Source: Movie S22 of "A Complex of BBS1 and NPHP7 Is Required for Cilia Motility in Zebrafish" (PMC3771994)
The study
The authors use morpholinos to knock down two ciliopathy-related genes, bbs1 and nphp7.2, singly or together in zebrafish embryos, and examine the pronephros (embryonic kidney) and its cilia.

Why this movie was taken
It belongs to a live-imaging set comparing pronephric tubule cilia in control, single- and double-knockdown embryos. This one is a double knockdown, filmed in the cloaca area at about 55 hpf (caption: zbbs1 0.1 mM + znphp7.2 0.2 mM; the main text gives these two doses the other way round). The transgenic line βact:Arl13b-GFP labels cilia with GFP, shown in grey. Single panel, live confocal; embryo in agarose, treated with BDM to remove interfering signal from blood flow. Methods state 30 frames per second, replayed in real time; 60 frames, no printed clock. Scale bar 10 µm. Cyan arrows, seen in the first frame but not the last, are not explained in this movie's caption; the text says arrows in the double-knockdown movies point to individual cilia. File order matches S22, though only the S21 caption mentions arrows.

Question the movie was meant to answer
Do the cilia in this region move, and if so, how?

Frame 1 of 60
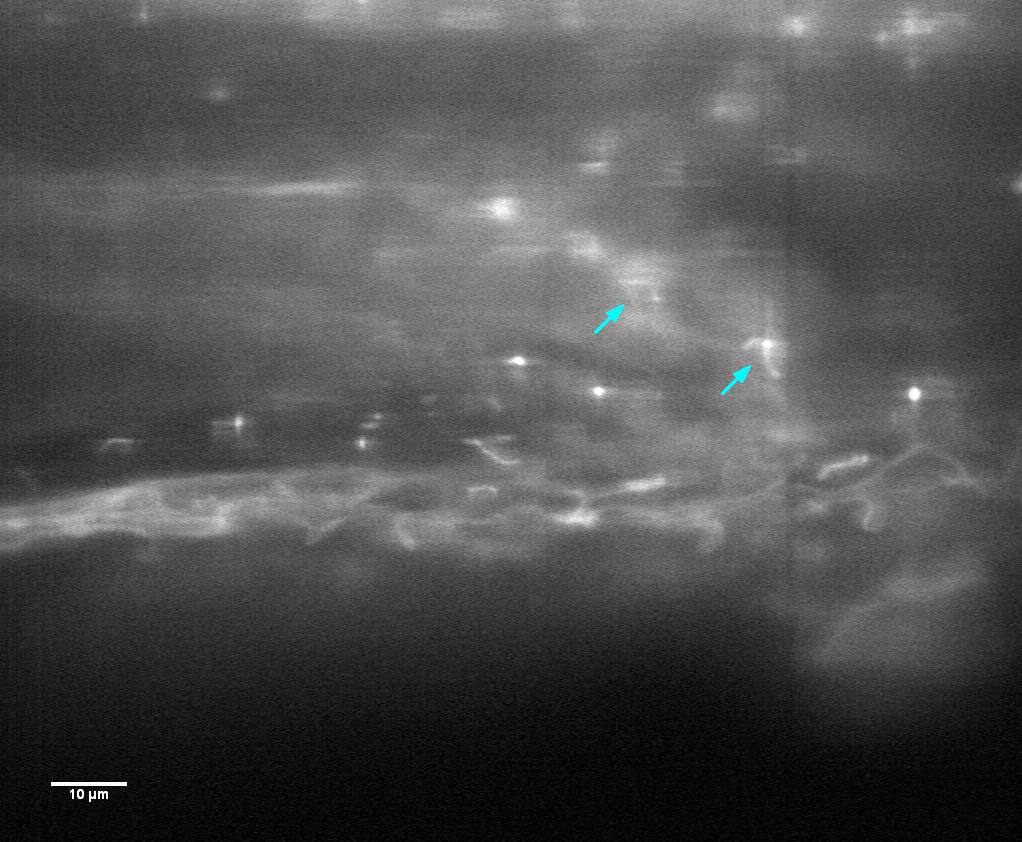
The pronephros is the embryo's first kidney: paired epithelial tubules that run along the trunk and empty at the cloaca. In normal zebrafish, motile cilia projecting into the lumen beat rapidly and help push fluid toward that outlet, with the heart supplying filtration pressure upstream. Arl13b-GFP sits in the ciliary membrane, so it outlines each cilium whether or not it beats. Bbs1 belongs to the BBSome, which traffics membrane proteins in cilia, while nphp7 genes are related to the transcription factor GLIS2. The double knockdown tests whether losing both alters the cilia's movement near the outlet.

At this moment, the tubule end probably follows the hazy row of signal sloping down toward the ventral margin. There, one arrowed cilium is resolved as a sharply bent process about 8 µm long, with a limb of about 5 µm, a short arm of about 3 µm and its brightest point where they meet. The other arrow points to a faint, streaked patch with no clear single shaft. The cilia appear sparse rather than packed in a continuous bundle, though some may lie out of focus. Short rods and dots nearer the ventral edge may be cilia of other tissues. The streaking could come from beating during exposure, but similar horizontal smears occur elsewhere, so this still frame cannot settle whether any cilium moves.

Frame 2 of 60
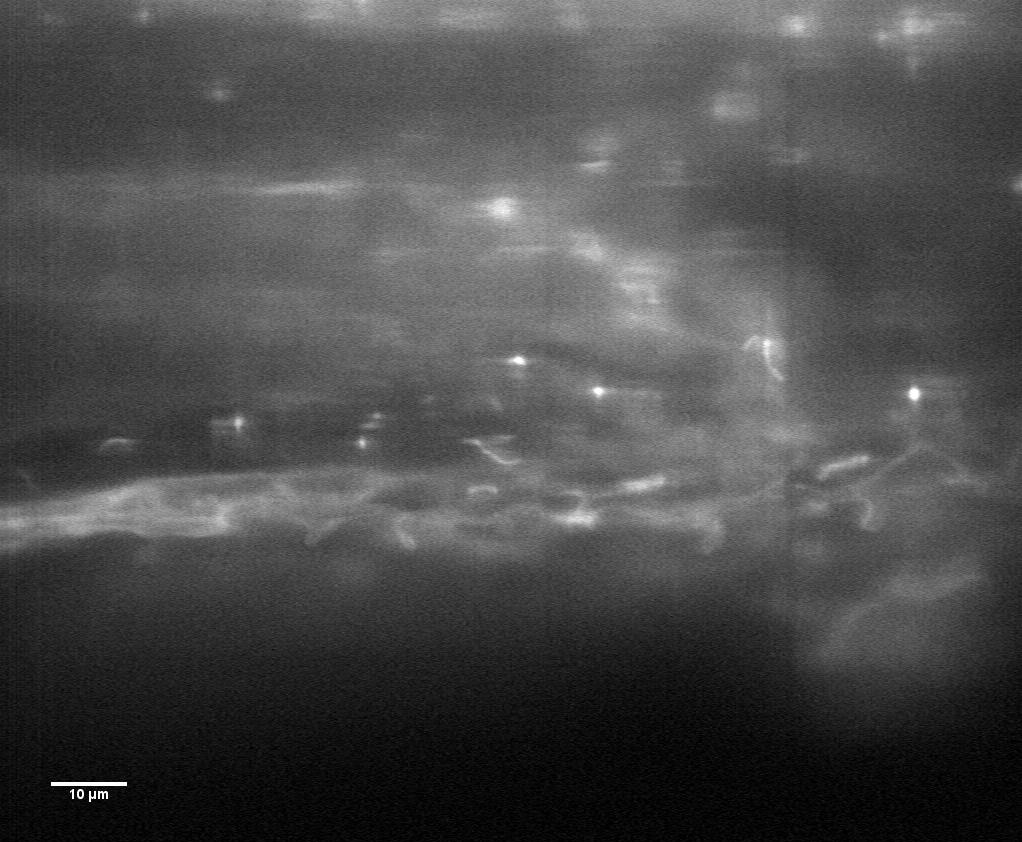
The two arrowed cilia are probably moving, because they are where the Arl13b-GFP pattern changes over this single interval of about 33 ms. The bent cilium near the outlet keeps its bright bend in place, but its lower limb goes from short and thick to thinner and more clearly curved, and its other arm droops slightly. In the streaked patch upstream, the short bars shift into a different stack. Rods and dots closer to the ventral edge hold their shape and position, which argues against drift of the whole embryo.

Axonemal dynein bending is the likely cause. In other work, normal pronephric cilia beat at roughly 20 Hz, so consecutive frames could catch different phases of a stroke, and a moving shaft scanned line by line could appear as stacked bars. This weakens the earlier idea that the patch is merely a static smear. One interval cannot distinguish a regular beat from an irregular twitch, or show whether fluid is being driven.

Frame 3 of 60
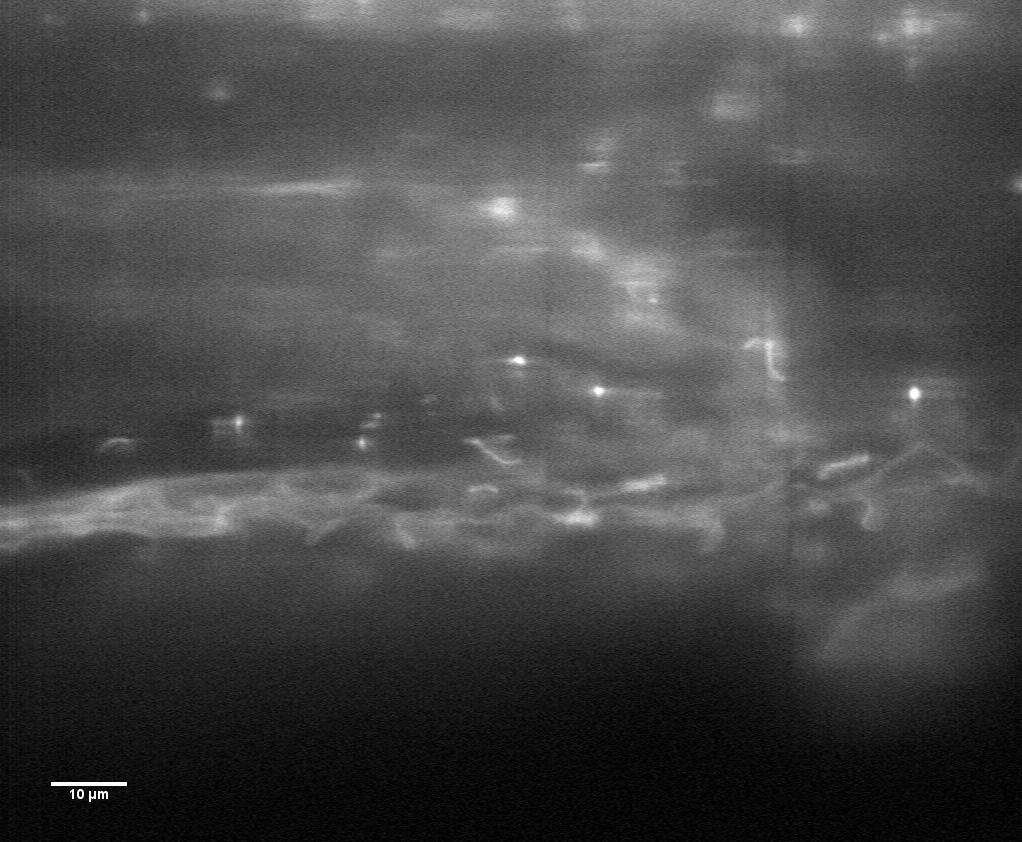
The arrowed cilium near the outlet keeps changing its curvature while staying anchored, which is better explained by active bending of its axoneme than by passive drift. Its lower limb, smoothly curved a frame ago, is now straight along most of its length and hooks sharply near its end. Its short upper arm now meets that limb at a clear corner, where a gap showed before, so the two are probably one cilium, though two overlapping cilia remain possible.

Bending confined to the end could mean a dynein-driven wave is travelling along the shaft. However, if this cilium beats near the normal rate, about two-thirds of a cycle passes between frames, so the wave's direction cannot be read from these two shapes.

In the upstream patch, the stacked bars give way to one faint bar and a small dot, consistent with a cilium moving through the focal plane. The rods nearer the ventral edge again hold still. Regularity of the beat remains untested.

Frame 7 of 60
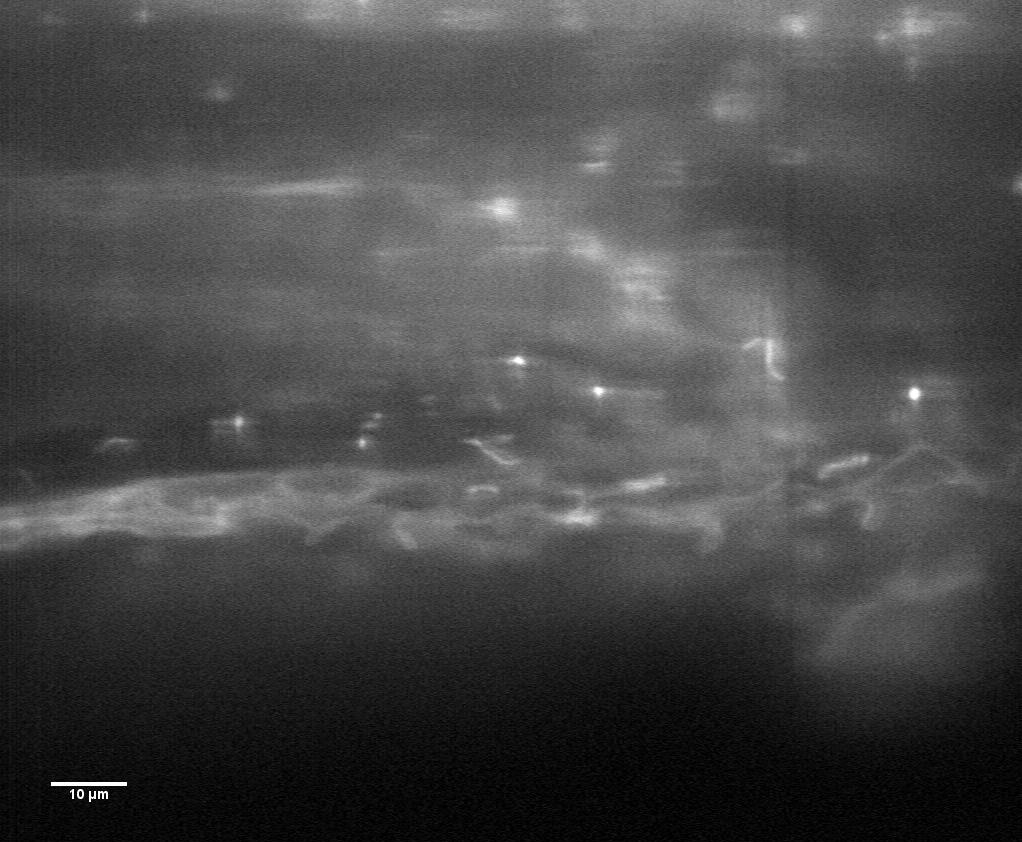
The arrowed cilium near the outlet makes only small movements over these four intervals (about 133 ms), well short of a full stroke. Its short arm, straight limb and hooked end keep their places, but the limb is not frozen. The junction brightens within the first 33 ms as the limb smooths, and about 67 ms later a faint point of Arl13b-GFP appears where the hook begins, then is gone in the current frame. Rods outside the tubule show no such changes, so slight bending in and out of the focal plane is the probable cause.

At the roughly 20 Hz reported for normal pronephric cilia, this span would hold two to three full beats, and 30 frames per second should have caught clearly different shapes. A beat locked to the frame rate could hide larger strokes. Otherwise, dynein may be acting weakly, the axoneme may be too abnormal to bend far, or the cilium may be between strokes.

In the upstream patch, the small dot persists, then dims and flattens in the current frame while the bar beside it shifts slightly ventrally. Because the rods stay unchanged, this is probably a small ciliary movement too.

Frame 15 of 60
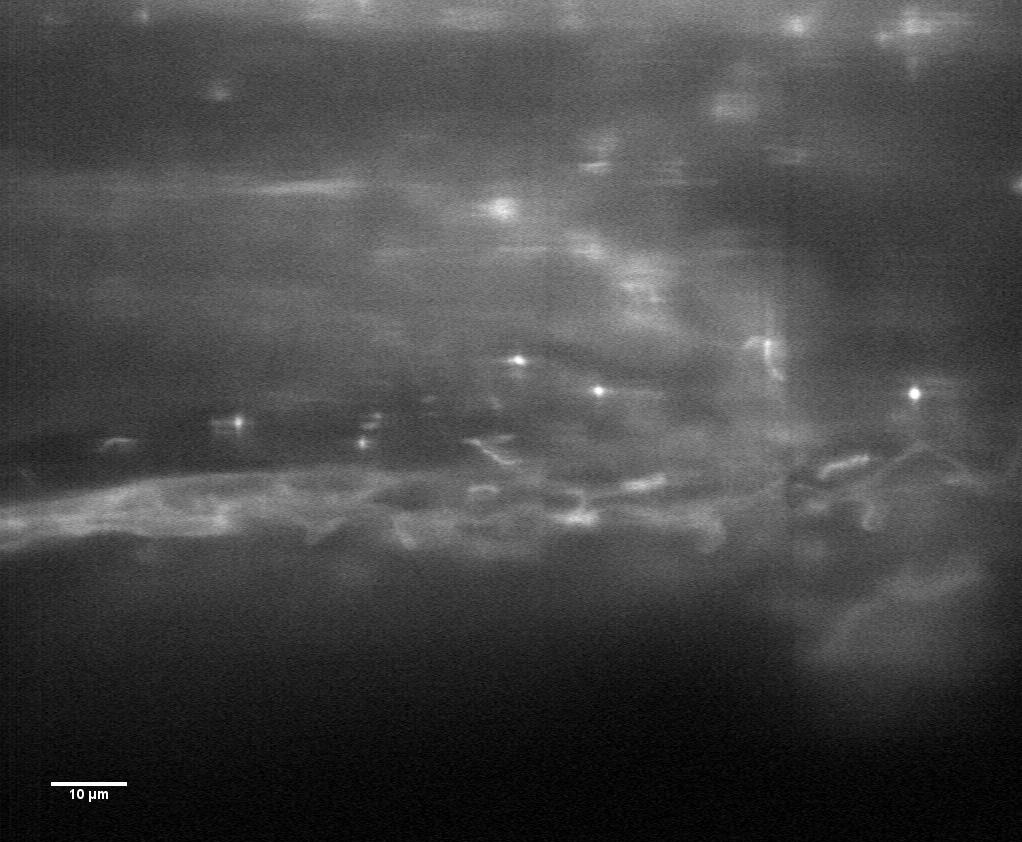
The arrowed cilium near the outlet makes one clear, reversible bend in these eight intervals (about 267 ms). In the first 33 ms, a compact spot of Arl13b-GFP appears midway along the limb. It then shifts about 1.7 µm toward the short arm over roughly 100 ms, stays at the junction for about 67 ms, and fades by the current frame. While the spot is bright, the limb thins, curves and draws its visible tip back by about half a micrometre, and the tip extends again as the spot fades. Neighbouring rods and dots stay in place.

The spot is probably a piece of shaft tilted along the viewing axis, so its travel would mark a bend moving along the axoneme. Its apparent speed, about 17 µm/s, is far above the roughly 2.5 µm/s of ciliary cargo trains in the alga Chlamydomonas (PMC11148470), so transport of Arl13b is unlikely. Dynein-driven bending fits best, though fluid could also push a passive shaft, and a beat close to the frame rate could look this slow.

In the upstream patch, the bar twice jumps about half a micrometre dorsally for a single frame, some 133 ms apart, and returns each time. This exceeds any change in the rods, so that site is probably moving as well. Neither site shows a sustained, full-amplitude beat.

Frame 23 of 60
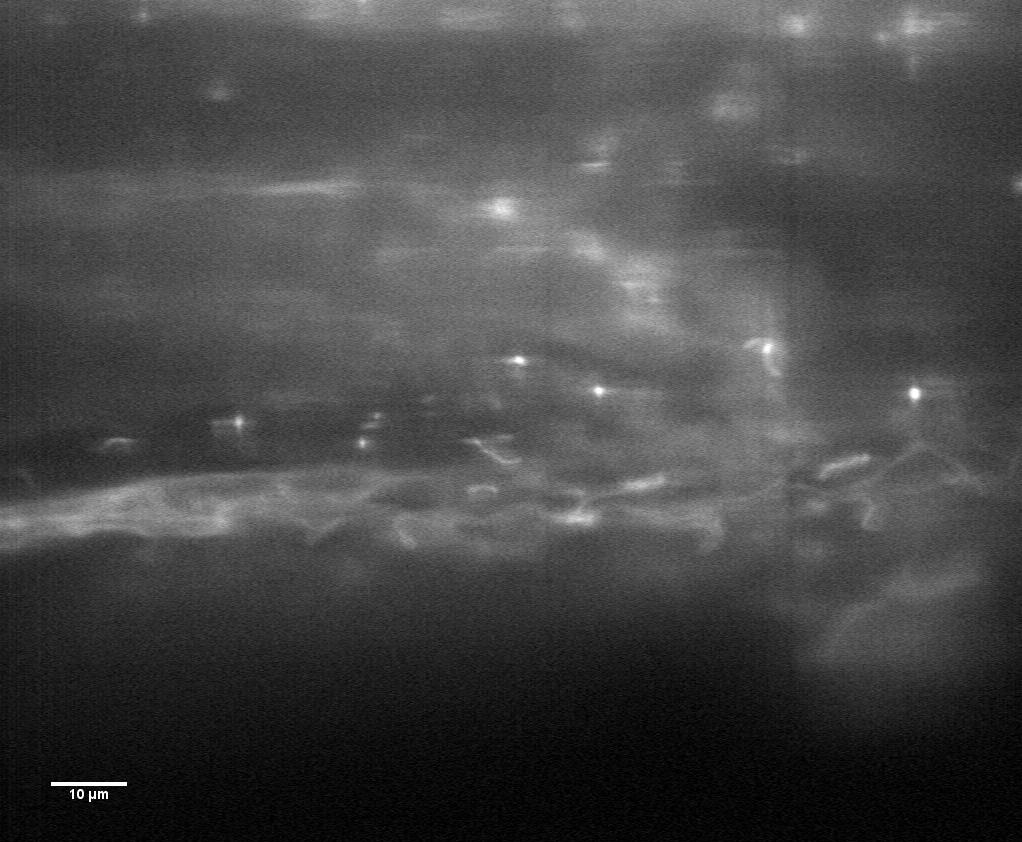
The arrowed cilium near the outlet is probably moving in small, rapid bends while staying anchored. Its curved limb relaxes into the straighter, hooked form over about the first 100 ms. A compact spot of Arl13b-GFP then appears midway along the limb, sits at the hook a frame before the current one, and in the last 33 ms lies about 1.7 µm closer to the short arm while the limb's visible tip draws back. Such a jump is too fast for Arl13b to accumulate there by transport; more likely, a different part of the shaft has swung toward the viewing axis, stacking its membrane signal. Neighbouring rods and dots hold still, which argues against embryo drift.

A second bend of the same kind fits residual dynein activity better than a rigid axoneme, although fluid could also push a passive shaft. An exact 20 Hz beat would repeat every third frame, and the latest shape does not match the one 100 ms earlier, but sparse sampling cannot establish the true rate or an irregular rhythm.

In the upstream patch, the bar shifts dorsally by roughly half a micrometre in one frame and drops back in the next. That is more than any rod moves, so a cilium there probably moves too, though no shaft can be traced.

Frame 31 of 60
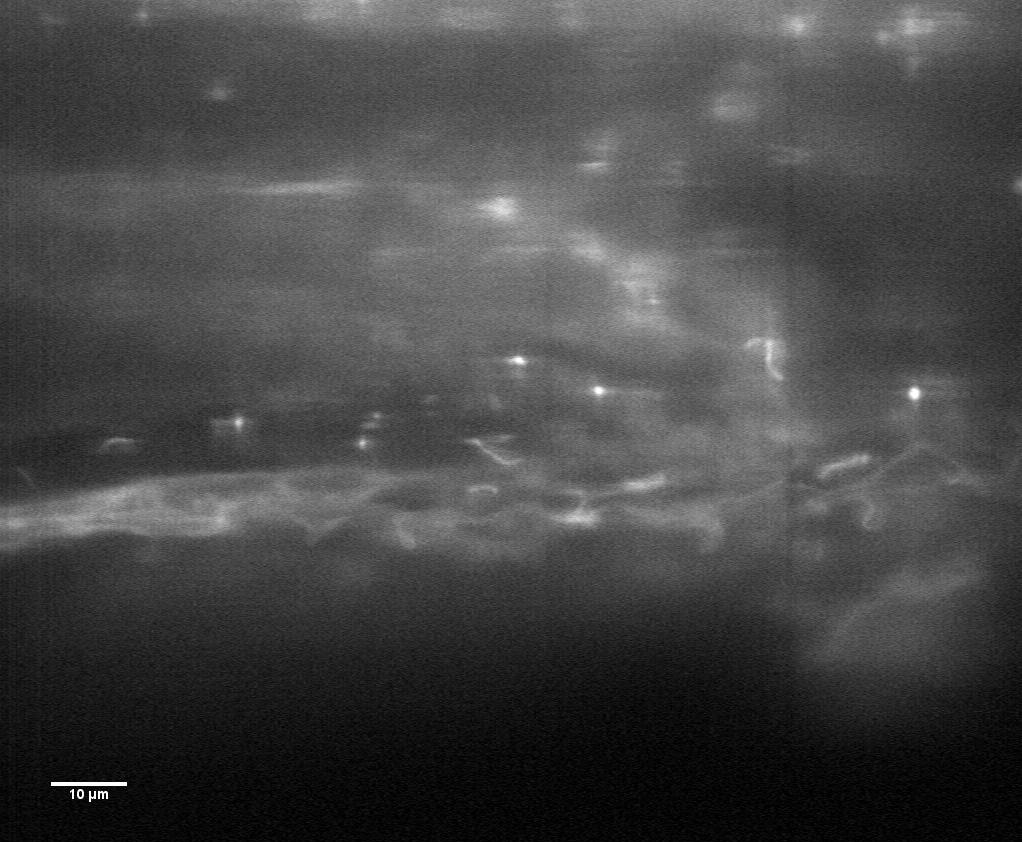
The arrowed cilium near the outlet is bending repeatedly and reversibly around a fixed position, which suggests its axoneme keeps some motility. The compact Arl13b-GFP spot near its junction persists for at least 33 ms and gives way to the straight, hooked limb. It then returns midway along a shorter limb, slides about 0.6 µm away from the short arm over 67 ms, and fades as the hooked form reappears. This supports a shaft tilting in and out of the viewing axis, since accumulated Arl13b would not come and go this fast. The slide runs opposite to the first one seen, so these shapes do not show a wave that always travels one way.

The two hooked phases lie about 167 ms apart, an apparent rate near 6 Hz. Sampled at 30 frames per second, a beat near 24 Hz would look the same, so this interval alone cannot separate slow bending from near-normal beating.

In the upstream patch, the bar again shifts dorsally for a frame or so, then briefly breaks into a slanted streak beside the dot, while rods near the ventral edge hold still. Something there is probably moving, but its stroke cannot be followed. Neither site reveals fluid flow.

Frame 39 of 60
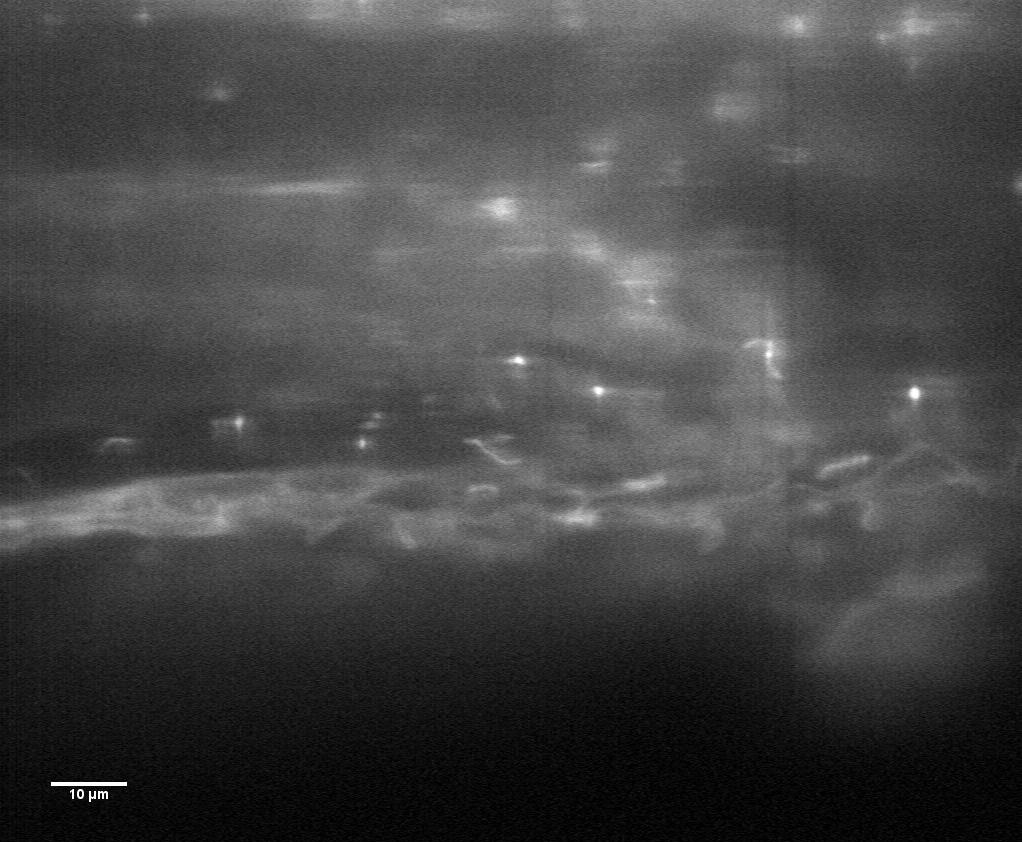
The arrowed cilium near the outlet passes from small shape changes to abrupt bends, which fits intermittent activity better than a steady beat. For about 167 ms it keeps its hooked form without a compact spot, though its junction brightens and its limb smooths briefly midway. Then, within 33 ms, a strong Arl13b-GFP spot appears near the junction, the limb shortens and curves, and most of this is undone one frame later. In the last 33 ms a weaker spot returns midway along the limb, as if part of the shaft tilted toward the viewing axis again.

The one-frame excursion is the largest change so far, and neighbouring rods do not share it. A regular 6 Hz beat, or its 24 Hz alias, should have brought the spot back during the quieter stretch, so an uneven rhythm is likelier. Beating locked to the frame rate remains possible but would have to slip suddenly.

Dynein may therefore be working in bursts. BDM suppresses heart contraction, so pulsatile fluid pushing is a less likely cause, though not excluded. In the upstream patch, the dot flares for single frames and the bar shifts slightly, which exceeds changes in the rods but gives no traceable stroke.

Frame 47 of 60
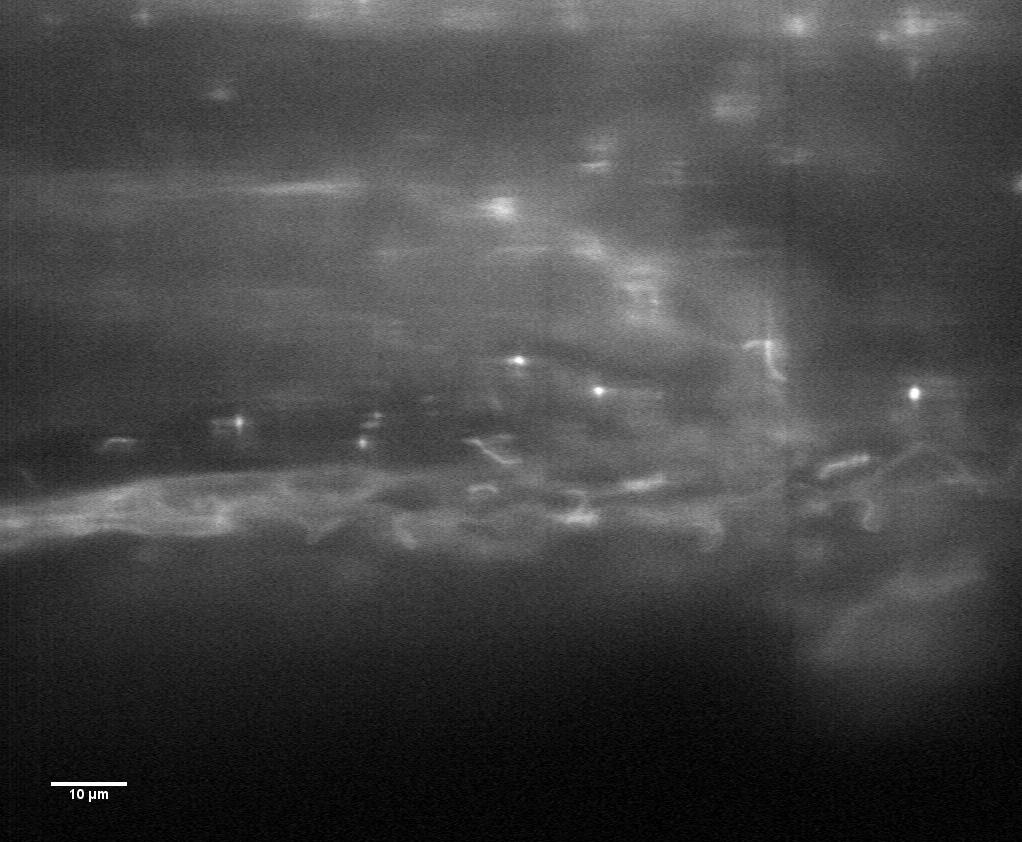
The arrowed cilium near the outlet goes on bending back and forth around a fixed position, but unevenly, which supports motility with an irregular rhythm. The compact Arl13b-GFP spot on its limb is gone within about 33 ms, as the straight, hooked limb returns and holds for at least 67 ms. The spot and a slightly shorter limb then reappear for about 33 ms, before the hooked form is back by the end.

The two spot phases begin no more than about 133 ms apart, but the spot is absent a further 133 ms later, so a strictly repeating four-frame cycle does not fit. Intermittent or uneven dynein activity is probable, although a near-normal beat of varying rate could look similar at this sampling.

In the upstream patch, the bar jumps dorsally by about half a micrometre for one frame and drops back, then does so again about 133 ms later, while the dot brightens in between and afterwards dims. Rods near the ventral edge hold still throughout, so the patch probably contains a moving cilium, even though no single shaft is resolved.

